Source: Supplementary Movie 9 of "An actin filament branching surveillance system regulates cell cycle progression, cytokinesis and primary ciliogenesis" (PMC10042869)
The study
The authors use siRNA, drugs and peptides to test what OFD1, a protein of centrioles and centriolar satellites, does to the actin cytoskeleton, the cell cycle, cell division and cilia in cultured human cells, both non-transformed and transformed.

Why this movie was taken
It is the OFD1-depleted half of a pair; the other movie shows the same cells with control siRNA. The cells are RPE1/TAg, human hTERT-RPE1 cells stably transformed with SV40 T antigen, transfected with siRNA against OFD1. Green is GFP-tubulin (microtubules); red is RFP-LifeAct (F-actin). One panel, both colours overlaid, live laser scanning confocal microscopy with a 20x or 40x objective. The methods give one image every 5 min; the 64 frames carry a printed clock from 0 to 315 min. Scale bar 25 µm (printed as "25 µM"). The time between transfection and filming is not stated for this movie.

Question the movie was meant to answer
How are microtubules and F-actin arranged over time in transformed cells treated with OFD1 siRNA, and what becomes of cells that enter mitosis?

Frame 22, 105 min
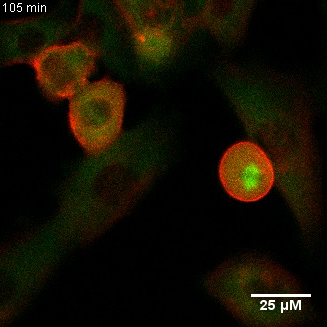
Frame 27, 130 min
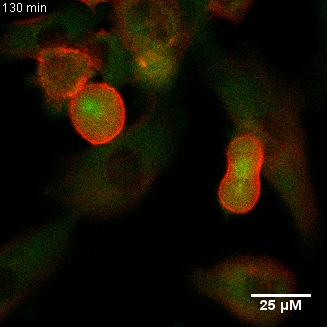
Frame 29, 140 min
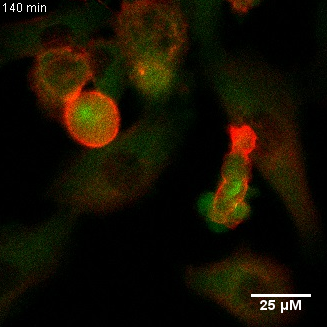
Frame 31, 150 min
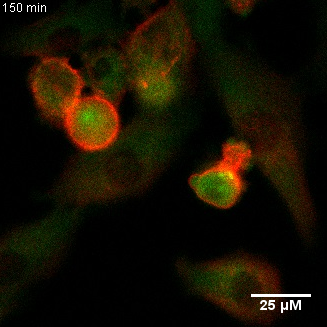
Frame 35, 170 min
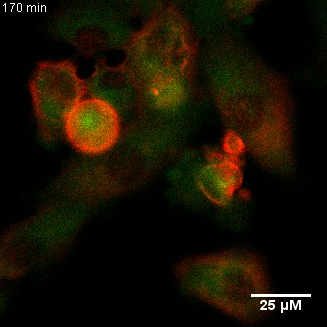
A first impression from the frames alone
The two halves of a furrowed cell contract and swell alternately. Seen: the upper half is a small LifeAct-dense cap at 140 min, the lower end is the cap at 145 min, and the upper half is small again at 150 min, while LifeAct-poor, tubulin-filled blebs swell on the opposite half. Known: polar blebbing and cytoplasmic oscillation occur in other cells when polar and furrow tension are unbalanced, and polar actin is normally reduced in anaphase. Inference: after OFD1 siRNA the polar cortex keeps contracting and drives cytoplasm through an open neck. The paired control divider did not do this. The real period is unknown at 5 min sampling, and only one cell shows repeated reversals.

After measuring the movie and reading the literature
One dividing cell squeezes its halves by turns
In one of the two dividing cells in this OFD1 knock-down movie, first one half and then the other became a small actin-packed knob while the opposite half swelled, before the cell ended as a single cell with two nuclei; whether the lack of OFD1 causes this is untested.

The tests that would settle this could not be run: 3-D volume of each half, faster sampling, a myosin marker, rescue, and a set of control and knock-down dividers. What follows is one cell, 1 of 2 dividers in the movie.

At 130 min the cell is a fairly even dumbbell. At 135 min the furrow is deep and the upper half blebs. At 140 min the upper half is a small LifeAct-dense knob and tubulin-filled, actin-poor blebs swell below. At 145 min the picture is inverted, and at 150 min it has flipped back. The red/green ratio of upper and lower poles runs 1.8/2.0, 6.0/1.2, 2.6/6.1, 2.7/1.0, 5.9/1.3, and the upper half's tubulin share 48, 28, 62, 28, 34%. The poles were alike before cleavage.

Some measurements weaken this. The 140-min value vanishes at the strictest threshold of one method. Area alone swings weakly, and total LifeAct in the upper half stays at 52-56%. The tubulin spot moves about 4 um down, 11 um up and 6 um down once whole-body movement is subtracted. In-plane area falls, so tilt is not excluded.

The upper knob then persists and the cell re-spreads; the authors mark two nuclei. The second divider makes one lasting lump without clear return. In Movie 7, 1 of 4 knock-down dividers viewed is strongly unequal and fuses back, but 10-min frames cannot show alternation. Control dividers look even by eye: 1 of 1 in Movie 8, 4 of 4 wholly in frame in Movie 6. The numerical control comparison was not usable.

The best explanation is polar-cortex shape instability. Movement of tubulin signal is seen; contraction, pressure and dependence on OFD1 are inferred.

The paper prints the 145-min frame in Fig. 5f and describes ring failure. In the passages and figure I read it does not describe the reversal, and its other two knock-down examples show no polar cap. Supplementary Fig. 5 was not viewed.

The kind of event is known: citing papers attribute shape oscillations to failed polar relaxation (Sedzinski 2011, not opened). The nearest paper opened with its own data, PMC4110400, shows unstable shape when mDia1 and Arp2/3 are both perturbed, but no significant effect of Arp2/3 alone in HeLa. What is left as new is the OFD1-siRNA setting, in one cell.

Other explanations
1) Tilt or focus change of a dumbbell: not excluded in one plane; in-plane area drops about 20%. It poorly explains opposite red/green changes at the two poles reversing twice. About 0.15.
2) Dying-cell blebbing: the cell re-spreads flat with two nuclei. About 0.05.
3) Light damage or reporter load: mean red and green rise rather than bleach, but field contents change, so this says little. One control divider is normal. About 0.1 as main cause; n=1 control.
4) Generic furrow failure of any origin, including an siRNA off-target: fits the movie equally well. Not exclusive of the mechanical explanation; about 0.5 for the causal question.
5) Low adhesion: both knock-down dividers round up, while the control divider stays spread. Untested.

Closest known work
Nearest opened with its own data: PMC4110400 (by keyword): in HeLa, mDia1 depletion plus Arp2/3 inhibition gives vigorous blebbing and very unstable shape in cytokinesis; Arp2/3 alone does not. Same: unstable shape. Different: polar cortex nearly lost, not a dense cap.
Nearest overall, not opened: Sedzinski et al. 2011, Nature 476:462. PMC8490981 (by keyword) says of it that failed polar relaxation in HeLa leads to ring instability and 'cell shape oscillations'; PMC8065111 (by keyword) cites it for unequal pressure destabilising the furrow.
PMC2527559: wiskostatin gives polar blebs and re-fusion to binucleate cells; Arp3 or N-WASP siRNA does not reproduce it.
PMC5691081: anillin siRNA, 79.6% binucleate; no oscillation passage matched.
PMC6408333: IPIP27 loss, equatorial blebbing and failure.
Left as new: only the setting, one OFD1-siRNA RPE1/TAg cell. One OFD1 search found no such report.

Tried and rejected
Thresholds of 75-95 leaked into the right-hand neighbour, so stricter masks and an end-quarter measure were added; f29 is threshold-dependent there.
The numeric control comparison failed. End-quarter values at f9-11 run from -0.6 to +1.1 and change sign with threshold. Fixed boxes give the right control daughter R/G 3.1-3.2 and the left 1.8-1.9 at f10-11, a one-sided difference that may include neighbours. So absence in the control rests on the images.
Spot shifts of 8/15/10 um in my first version ignored whole-body movement and are replaced. No period estimated: 5-min sampling can alias. A first script failed on import.

